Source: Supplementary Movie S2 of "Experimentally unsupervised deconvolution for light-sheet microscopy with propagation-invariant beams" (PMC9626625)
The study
The authors train a neural network to deconvolve light-sheet images made with Airy or Bessel beams, whose side lobes blur the picture. Training uses simulated images built from the known point-spread function plus unpaired real images, without experimental ground truths. They test it on beads, mouse oocytes and embryos, mouse brain and fish.

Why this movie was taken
It applies the method to open data recorded by another group (Takabezawa et al.): a developing Medaka embryo imaged by multiphoton light-sheet microscopy with a Bessel beam. Each frame is a maximum intensity projection in the xy (en-face) plane. Left (LR): the low-resolution images as provided. Right (DL): the same images after deep-learning deconvolution. Grey level is fluorescence; the text available here does not state the fluorescent label or genotype. The printed clock runs from 0 to 4330 min, with t = 0 at 78 hours past fertilisation; the number of distinct frames suggests one every 10 min. No scale bar is visible in the frames shown.

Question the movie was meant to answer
How do the LR and DL versions of the same developing embryo compare, in fine detail and background, across the timelapse?

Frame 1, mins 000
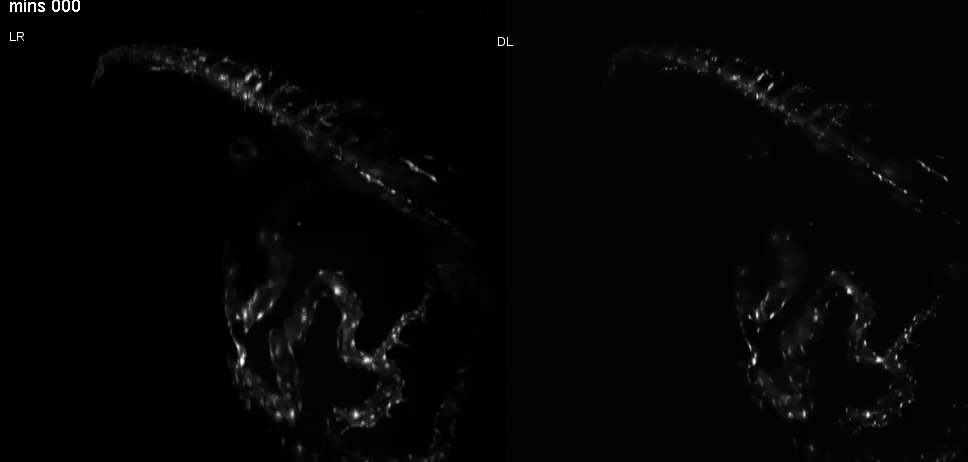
A medaka embryo, 78 hours past fertilisation, lies along its yolk while its vessels are being built. The label is not stated here, but the group that recorded the data describes following FLT4-EGFP embryos from about 80 hours to hatching (PMC8137944), so the signal is probably EGFP under FLT4 (VEGFR-3). They use it to mark lymphatic endothelial cells; in zebrafish flt4 is also a venous marker (PMC13078597), which would explain labelled blood vessels.

Along the tapering tail and trunk, a deep row of labelled cells follows the axis and gives off short, repeated side branches, as expected of intersegmental vessels between the muscle blocks. Beside the trunk lie two short broken strands, perhaps early longitudinal vessels. Over the yolk, wide winding tubes, probably veins returning blood to the heart, have dim walls studded with bright spots, probably the thicker, nucleus-containing parts of endothelial cells. One narrower branch bears thin pointed projections, which could be sprouting tips; a single frame cannot show growth. At the yolk's edge a short funnel-shaped strand links two wide vessels.

DL sharpens the bright cell bodies and removes haze around them, but faint walls also weaken, so a dim wall in DL need not mean a missing vessel.

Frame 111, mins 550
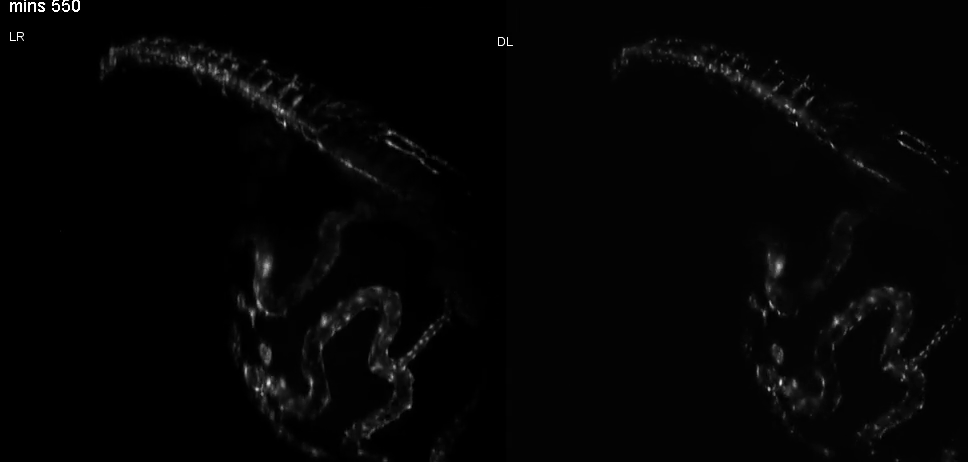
The yolk vessels are maturing and losing links more than spreading. The narrow side branch loses its pointed projections within about four hours, then straightens into a thin tube with evenly spaced bright spots. None of those projections grew into a lasting branch, so my suggestion of sprouting tips now looks weaker; they were more likely exploratory protrusions that retracted. At the yolk's edge, the funnel-shaped link thins to a thread by about 370 to 490 min and can hardly be followed by 550 min, leaving its bright cell body isolated. This loss also shows in the side projection of the same volumes, so it is probably real pruning, with endothelial cells drawing out of a poorly perfused link as flow-driven remodelling does elsewhere; flow itself is not visible.

Along the body, the side branches become better defined, some with widened or forked tips. Beside the trunk, the short broken strands lengthen into two parallel lines of cells. The source group reports that lymphatic endothelial cells begin forming the trunk vessel at about this age (84 hours; PMC8137944), so these may be early lymphatics. DL separates the branch's spots well but thins the faint walls between them.

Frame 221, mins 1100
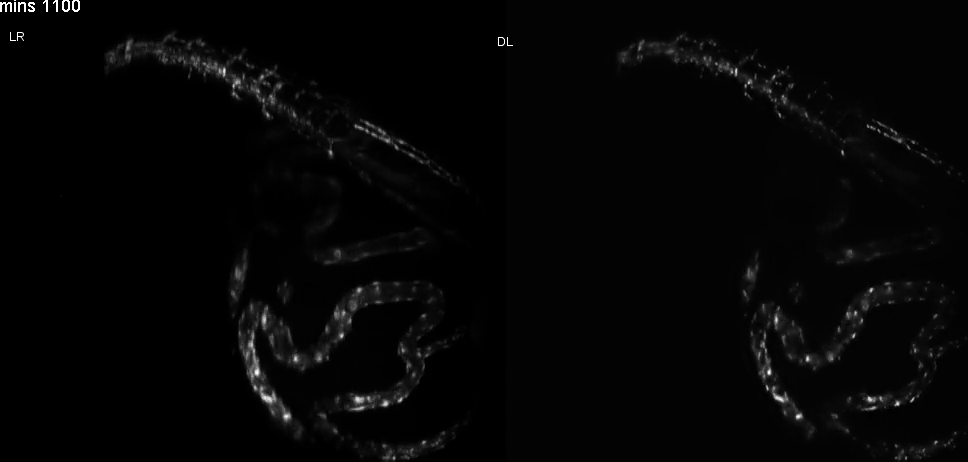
A paired vessel is extending along the trunk toward the tail while the yolk turns into a new view. The two strands beside the trunk become longer, brighter and more continuous, and in the side projection of the same volumes they lie near the body surface, well clear of the deep axial row of vessels. Their tailward tips draw closer to the next intersegmental branch. This fits the dorsal lymphatic, which the source group reports forms from cells migrating straight toward the tail (PMC8137944); the fading of the axial row beneath could still reflect the body rolling.

On the yolk, a wide tube appears at the edge between about 740 and 1010 min, continuous with the winding vessel. The side projection already shows a wide tube arching round the yolk by about 740 min, so rotation explains this better than cells merging into a new tube. The upper vessel also swings from steep to nearly level. The isolated bright cell body left by the lost link stays separate. The side branch grows no new projections.

In the tail, short branches now stand out on both flanks and several tips look T-shaped; continuous joining is not clear. DL crisps the spots but nearly erases the faint vessels near the trunk.

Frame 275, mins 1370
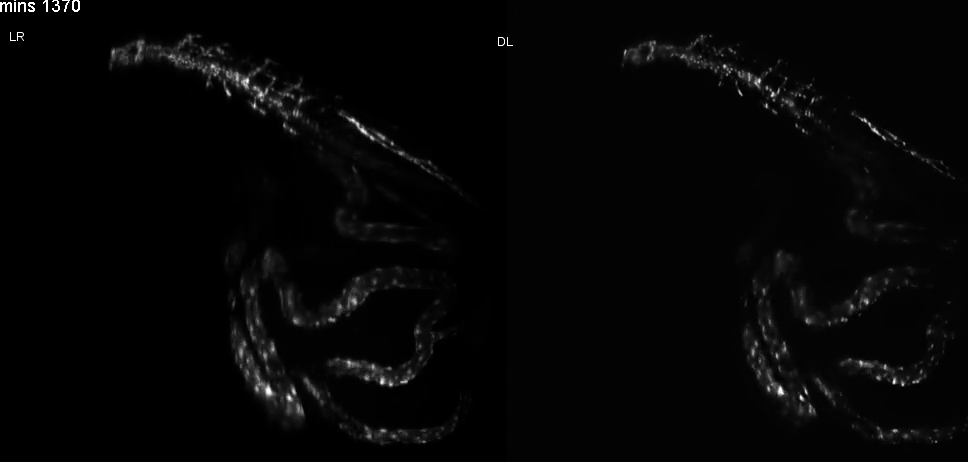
The paired trunk vessel closes on the tail's intersegmental branches, while the yolk circulation keeps its layout and turns. In the side projection of the same volumes, the strands' tips start clearly short of the nearest branch at 1100 min and appear to touch it by 1370 min, and the two strands draw together over part of their length. Slight rolling could bring the strands into overlap, but it does not explain the closing gap, so tailward migration of probable lymphatic endothelial cells is more likely.

At the yolk's edge, the wide tube broadens from about 1240 min and by 1370 min appears as two parallel tubes with a dark gap. A tube could split if pillars of endothelium grew across its lumen, but the lowest vessel also rises into view while the side branch slips toward the edge, so rotation is more likely. The side projection shows the two tubes as separate limbs meeting at a bend.

The level upper tube is now joined to the steep limb beside it by a clear elbow, so they are probably one vessel. Tail side branches stand out on both flanks, though joining remains unproven. DL keeps the gap between the edge tubes but weakens the elbow's faint walls.

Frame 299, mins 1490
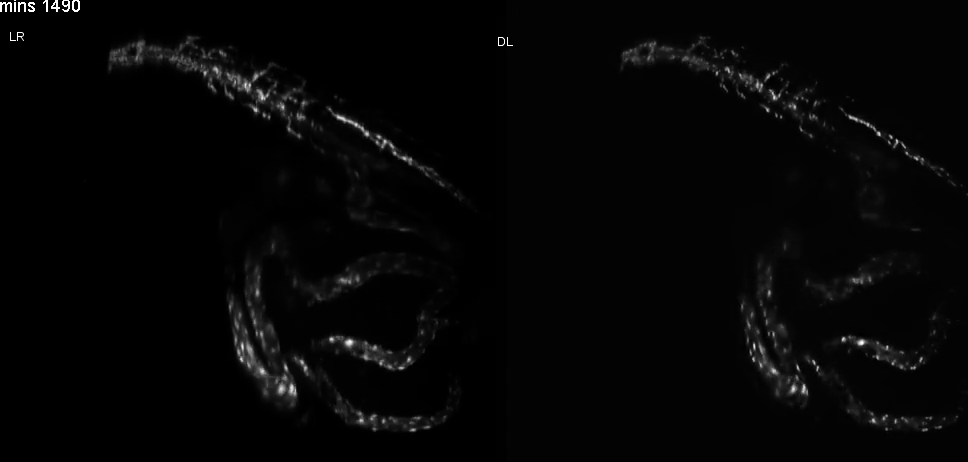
The trunk's longitudinal vessel grows past an intersegmental branch, while the yolk turns more than it is rebuilt. The two strands now condense into one thicker line over much of their length, and in the side projection the leading tip lies beyond the branch it had just reached at 1370 min. This supports cells migrating toward the tail to build the probable dorsal lymphatic.

The two parallel yolk-edge tubes meet in a bright, rounded bend at their lower end. The side projection shows the same bend joining the limbs in depth, so they are two limbs of one hairpin vessel and not an overlap.

The limb linking the inner edge tube to the winding vessel dims, and the level tube near the trunk narrows. Much of this happens between 1390 and 1410 min, faster than expected for endothelial cells to regress a wide tube, so a shift in depth or angle is more likely. Elsewhere the lining keeps its spaced bright spots, with no sign of general vessel loss.

Tail side branches themselves change little. DL sharpens the hairpin's spots but makes the fading limb look almost disconnected.

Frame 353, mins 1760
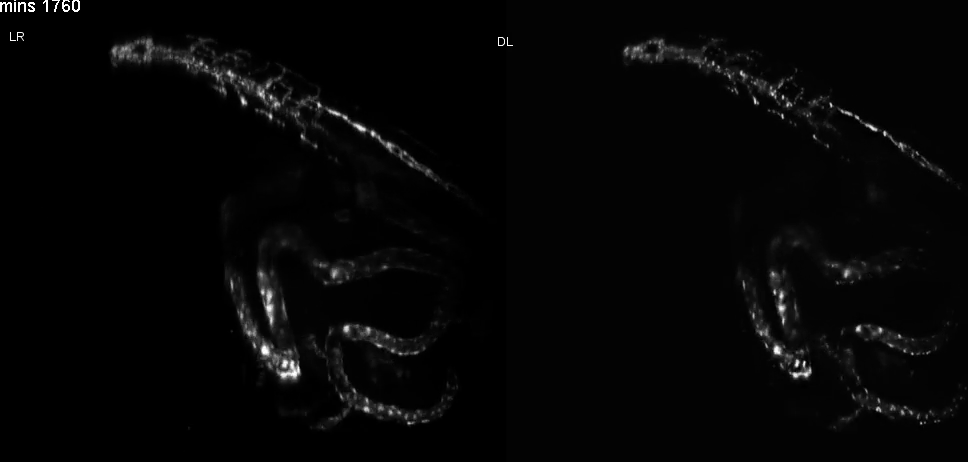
The tail is being wired together as the probable dorsal lymphatic advances: the bright line's tip, still short of the next branch in this view at 1490 min, reaches that branch's base by 1760 min, and its two strands now read as one thick cord. Some intersegmental tips on one flank are joined by a thin lengthwise strand, outlining nearly closed loops, which suggests neighbouring vessels connecting, though overlap could mimic this.

On the yolk, the limb between the inner edge tube and the winding vessel returns from about 1620 min as an arch, supporting a shift in depth rather than regression. The winding vessel also shows a smooth, wide bend into the lowest vessel, with a narrow spur beside it. At 1490 min their ends looked separate, but at 1100 to 1240 min they had met at a corner, and the hairpin is rising, so turning probably exposed an existing bend. Widening of a thin link by endothelial remodelling cannot be excluded.

A faint streaky patch appears inside this bend, perhaps deeper tissue coming into view. DL keeps the new bend's spots but leaves the arch very faint.

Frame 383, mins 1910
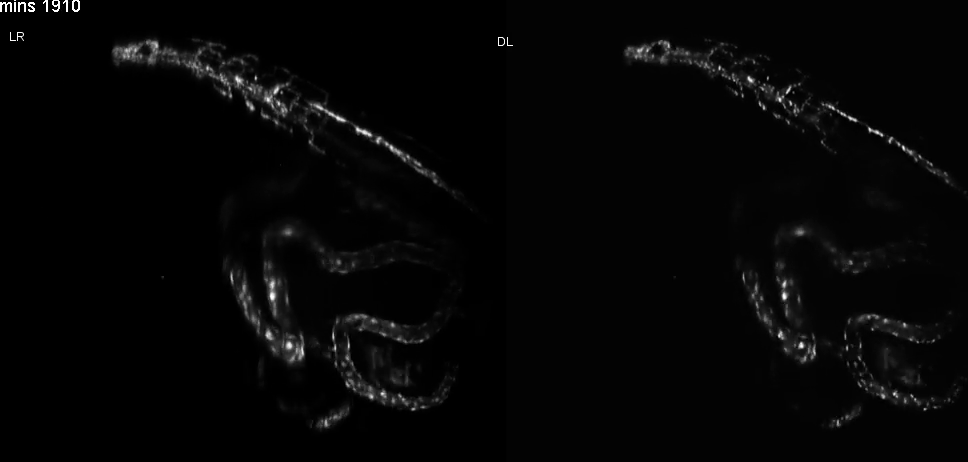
The longitudinal trunk vessel continues toward the tail: its bright tip, level with an intersegmental branch at 1760 min, now lies clearly beyond it. Tail loops persist and look slightly more complete, modestly supporting joining between neighbouring branches.

The bend between the winding and lowest yolk vessels is an even, well-lined tube, with continuous walls and regularly spaced bright spots. The spur beside it is a thin strand running toward the hairpin at 1860 min and only a few faint dots by 1910 min. Endothelial cells could be leaving a poorly perfused link, but the hairpin is rising at the same time, so a narrow vessel tilting out of view is equally possible.

Inside the bend the streaky patch is brighter. Its ragged, striped outline differs from the smooth vessels around it, as expected of deep tissue that moves during the scan, perhaps the heart or other head tissue beneath the yolk. The branch beneath the lowest vessel disappears, returns and now lies apart from it, so it may be a separate vessel passing beneath.

DL preserves the arch better but weakens the level tube, and nearly loses the spur.

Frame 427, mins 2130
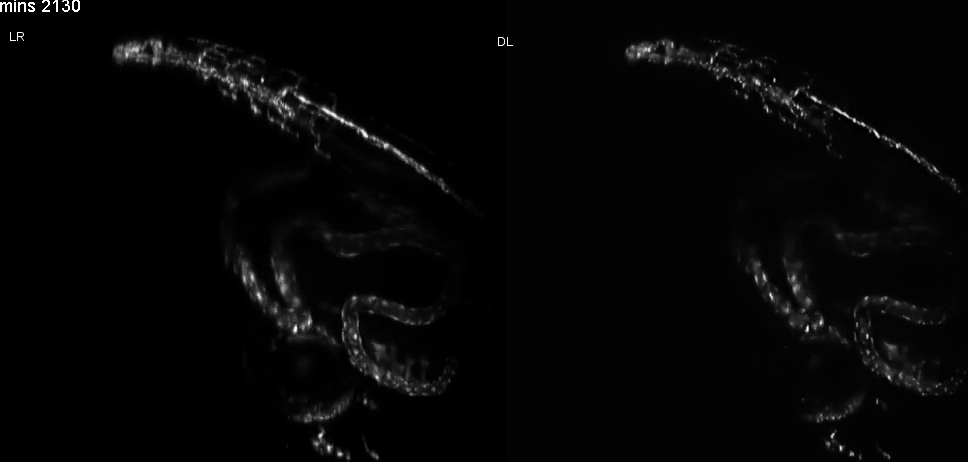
The probable dorsal lymphatic keeps extending: its tip now lies well past the intersegmental branch it reached at 1760 min. Between 1490 and 2130 min it has gained about two branch spacings, or roughly five hours per segment, a steady advance that fits migrating endothelial cells better than rolling.

On the yolk, the thin link beside the wide bend returns from about 1920 to 1940 min and by 2130 min runs as a continuous strand from the foot of the hairpin to the bend. Its quick return favours a narrow vessel that had tilted out of view. The embryo also moves: between 2100 and 2130 min the hairpin rises while the arch and level tube dim together, too fast for regression.

Below the hairpin, a faint, rounded body with a weak central glow becomes clearer, and bright cells appear beyond it from about 2020 min. What I took for a separate vessel forms its lower border. This body may be an eye ringed by vessels, or the yolk's oil droplet. The streaky patch inside the bend persists.

Tail loops change little. DL keeps the link's bright spots but breaks its continuity, and nearly loses the arch.

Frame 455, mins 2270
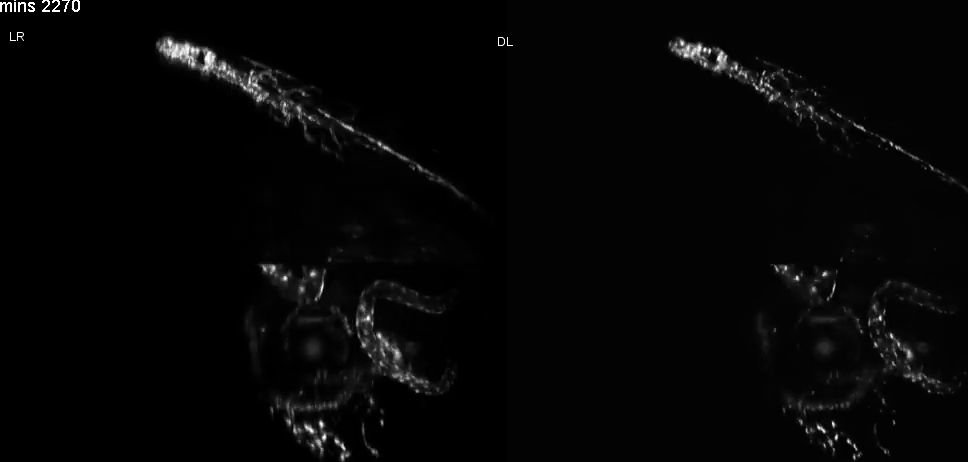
The embryo holds nearly still for almost two hours, then moves between 2240 and 2270 min, too fast for growth and most likely by muscle contraction. The source group removed the egg's shell before imaging and described a hollow gel holder for such embryos (PMC8137944), so it had room to move. A small shift at 2250 min raises the hairpin away from the rounded body. At 2270 min the tail is displaced headward and straightened, while the head below keeps its earlier pose; the hairpin ends at a ruler-straight edge, and the arch and level tube are missing above it. The embryo probably moved part-way through the scan, so the upper and lower body were caught in different poses. These vessels have not regressed, and the mismatch does not show that head and tail bend separately.

The rounded body gains a central spot, distinct from about 2220 min, and shows concentric rings with bright cells along its border. This favours an eye, with lens and surrounding vessels, over an oil droplet, although a refracting droplet could also look ringed.

A thin line runs along several outer branch tips in the tail, modestly supporting joining of intersegmental vessels. DL keeps the eye's central spot and rim cells but also preserves the false straight edge.

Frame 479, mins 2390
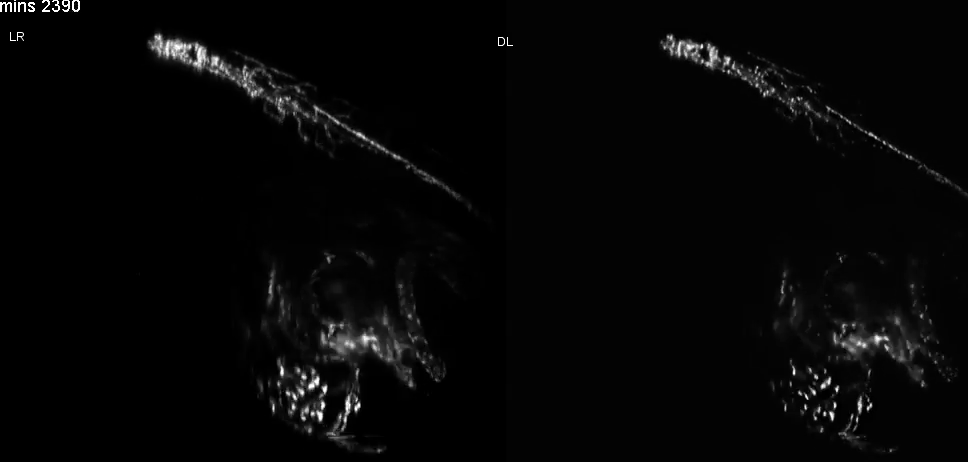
The embryo alternates between two postures, moving tail and head together. The tail returns to its usual curve and the hairpin's limbs are whole again by 2280 min, confirming that they had not regressed. At 2320 min it rolls briefly: the tail slides headward, the hairpin shrinks and more labelled cells appear beyond the eye, and all of this is undone by 2330 min, when a duplicated strip marks motion during the scan. Growth cannot reverse in ten minutes, so muscle-driven movement is the likely cause.

A larger roll begins around 2370 min and is complete by 2390 min. The hairpin leaves view, the winding vessel shows mainly one steep limb, and a small ring dotted with cells, probably the eye's border seen from a new angle, lies closer to the trunk. A blurred bright mass stands beside it, probably the streaky tissue previously seen inside the yolk bend, now exposed. It could be the heart or other head tissue, but beating cannot be judged at this sampling. More elongated cells come into view beyond the eye.

DL separates the cell cluster well but leaves the mass hazy.

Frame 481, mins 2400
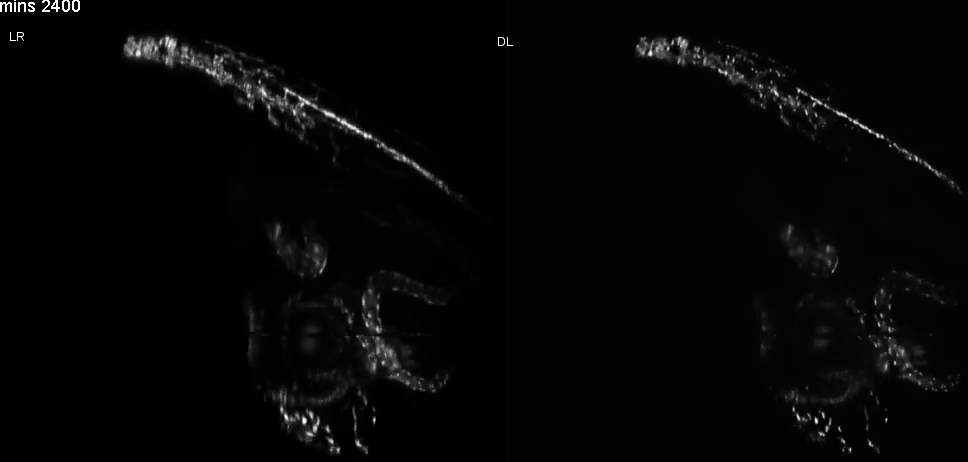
The embryo rolls back within ten minutes, so the posture at 2390 min was brief. The rounded body shows its central spot and concentric rim again, with bright cells along the lower border, as expected if an eye faces the objective once more. A hazy U-shaped vessel returns between the eye and trunk; its rounded lower bend fits the hairpin, although its limbs end abruptly. The winding yolk vessel again shows an elbow and two limbs, with walls lined by spaced bright spots, so the endothelium has not lost or rebuilt these tubes.

The tail slides back tailward and regains its curve in the same step, which favours one whole-body movement, probably through muscle contraction, over separate head and tail movements. The line of the probable dorsal lymphatic keeps its place among the intersegmental branches, so the turn has not altered it.

The blurred mass dims to a patch beside the yolk bend and much of the cell cluster leaves view, so the mass remains unidentified. A dark seam splits the eye's central spot, so its apparent doubling is not anatomical. DL keeps that seam, sharpens the vessel's spots and weakens the rings.

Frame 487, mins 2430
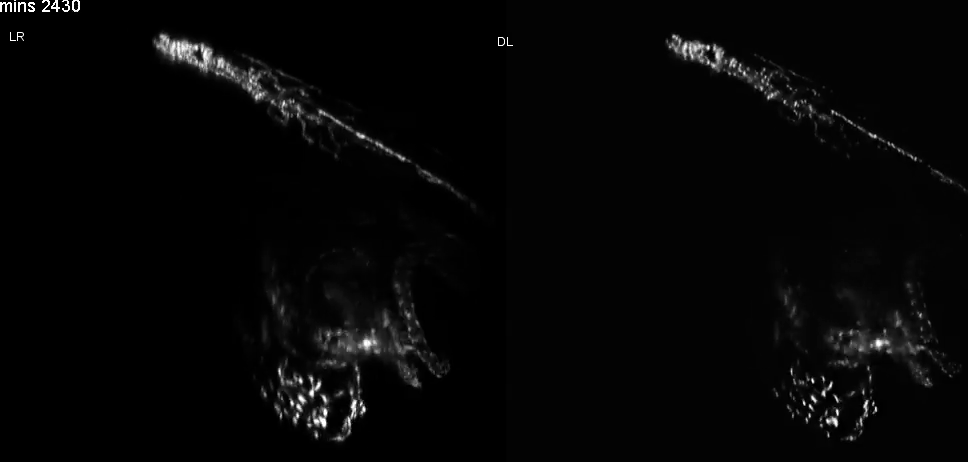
The embryo stays in its restored posture for about ten minutes, then rolls again, so it is alternating between nearby positions in its holder. The roll starts gently by 2420 min, when the hairpin and the eye's central spot fade, and completes by 2430 min. The tail slides and straightens in the same step, again showing whole-body movement.

The blurred mass returns with a very bright core, between the presumed eye and the yolk vessels. Beside it, the winding vessel loses its elbow from view and a second tube emerges at 2420 min, so two labelled tubes approach the mass. In medaka, yolk veins drain to a heart beneath the head, so this modestly supports heart or its inflow, though overlap could mimic a junction.

More of the elongated cells beyond the eye are exposed, too fast for proliferation. In the side projection they lie scattered over the outer surface of a rounded dome. In zebrafish, isolated FLT4-pathway-dependent lymphatic endothelial cells sit on the brain's surface over the optic tectum (PMC8067019), so these may be a similar population, though that is a guess. DL separates those cells but thins the new tube's walls.

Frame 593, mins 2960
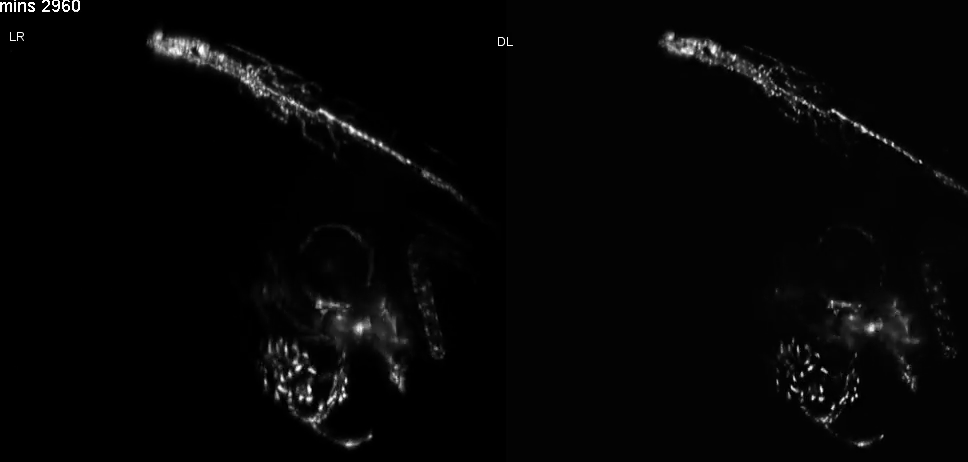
The embryo swings several more times before it largely settles. The yolk elbow and the curved-tail pose return at 2450 min, give way by 2460 min, return again around 2500 to 2520 min and are lost by 2530 min. Head and tail switch together each time, showing whole-body movement. Smaller tilts continue afterwards. The mass brightens and dims between samples, at 2780 and 2960 min against 2870 min, so either tilt or a heartbeat caught at different phases could contribute.

The settled view strengthens the eye interpretation. A thin vascular arc rings the central spot, and a T-shaped vessel meets its lower border, plausibly an ocular supply or drainage route. The winding tube now lies clear of the mass, so my two-tube convergence looks weaker; only the shorter tube appears attached.

A curved strand borders the elongated cells, first seen clearly at 2550 min as the head turned and then persisting, so it was exposed rather than newly grown.

In the tail, the longitudinal line now shows as a thin strand reaching close to the bright cell cluster near the tail tip, beyond the branches it had passed by 2130 min. DL keeps the curved strand but fragments the eye's arc.

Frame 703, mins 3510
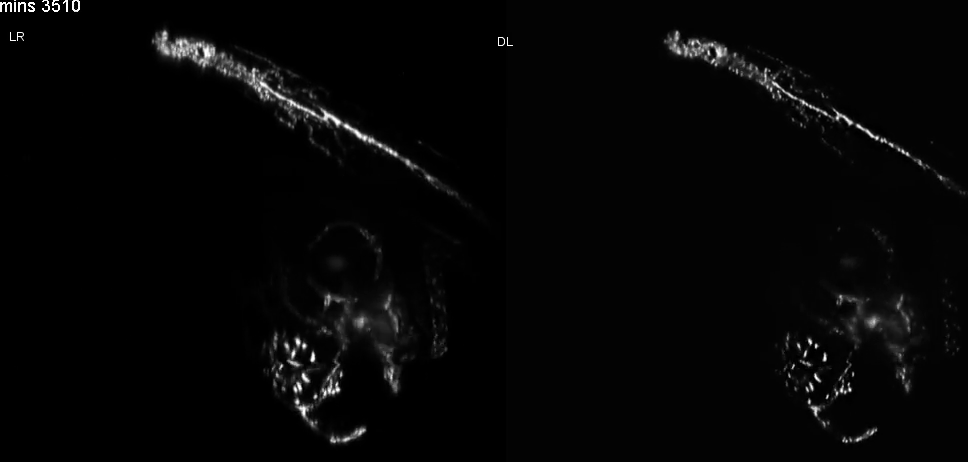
The longitudinal vessel in the tail is filling in toward the tail tip. Its tailward stretch was a thin strand at 2960 min; it brightens from about 3100 min and by 3380 to 3510 min runs as a nearly continuous bright line to the cell cluster near the tip. In the side projection it lies along the body surface, separate from the deep axial vessels and meeting the ladder of intersegmental branches, so it is probably the dorsal lymphatic completing its length. In the hindmost region, the source group reports that cells sprout from intersegmental lymphatics and connect lengthwise (PMC8137944), which could supply this last stretch.

The head's vessels keep their layout. The ring around the eye's centre is nearly complete by 3050 min, and a stalk joins its lower border to a junction beside the elongated cells, where a wider arc also arrives; flow direction is unseen.

The elongated cells shift position and angle slowly while the eye barely moves, suggesting migration, though single cells cannot be tracked. The mass's core brightens and dims irregularly from one sample to the next, without a lasting loss; heartbeat or slight tilt could do this. DL keeps the tail line but breaks the eye ring and reduces the winding tube to dots.

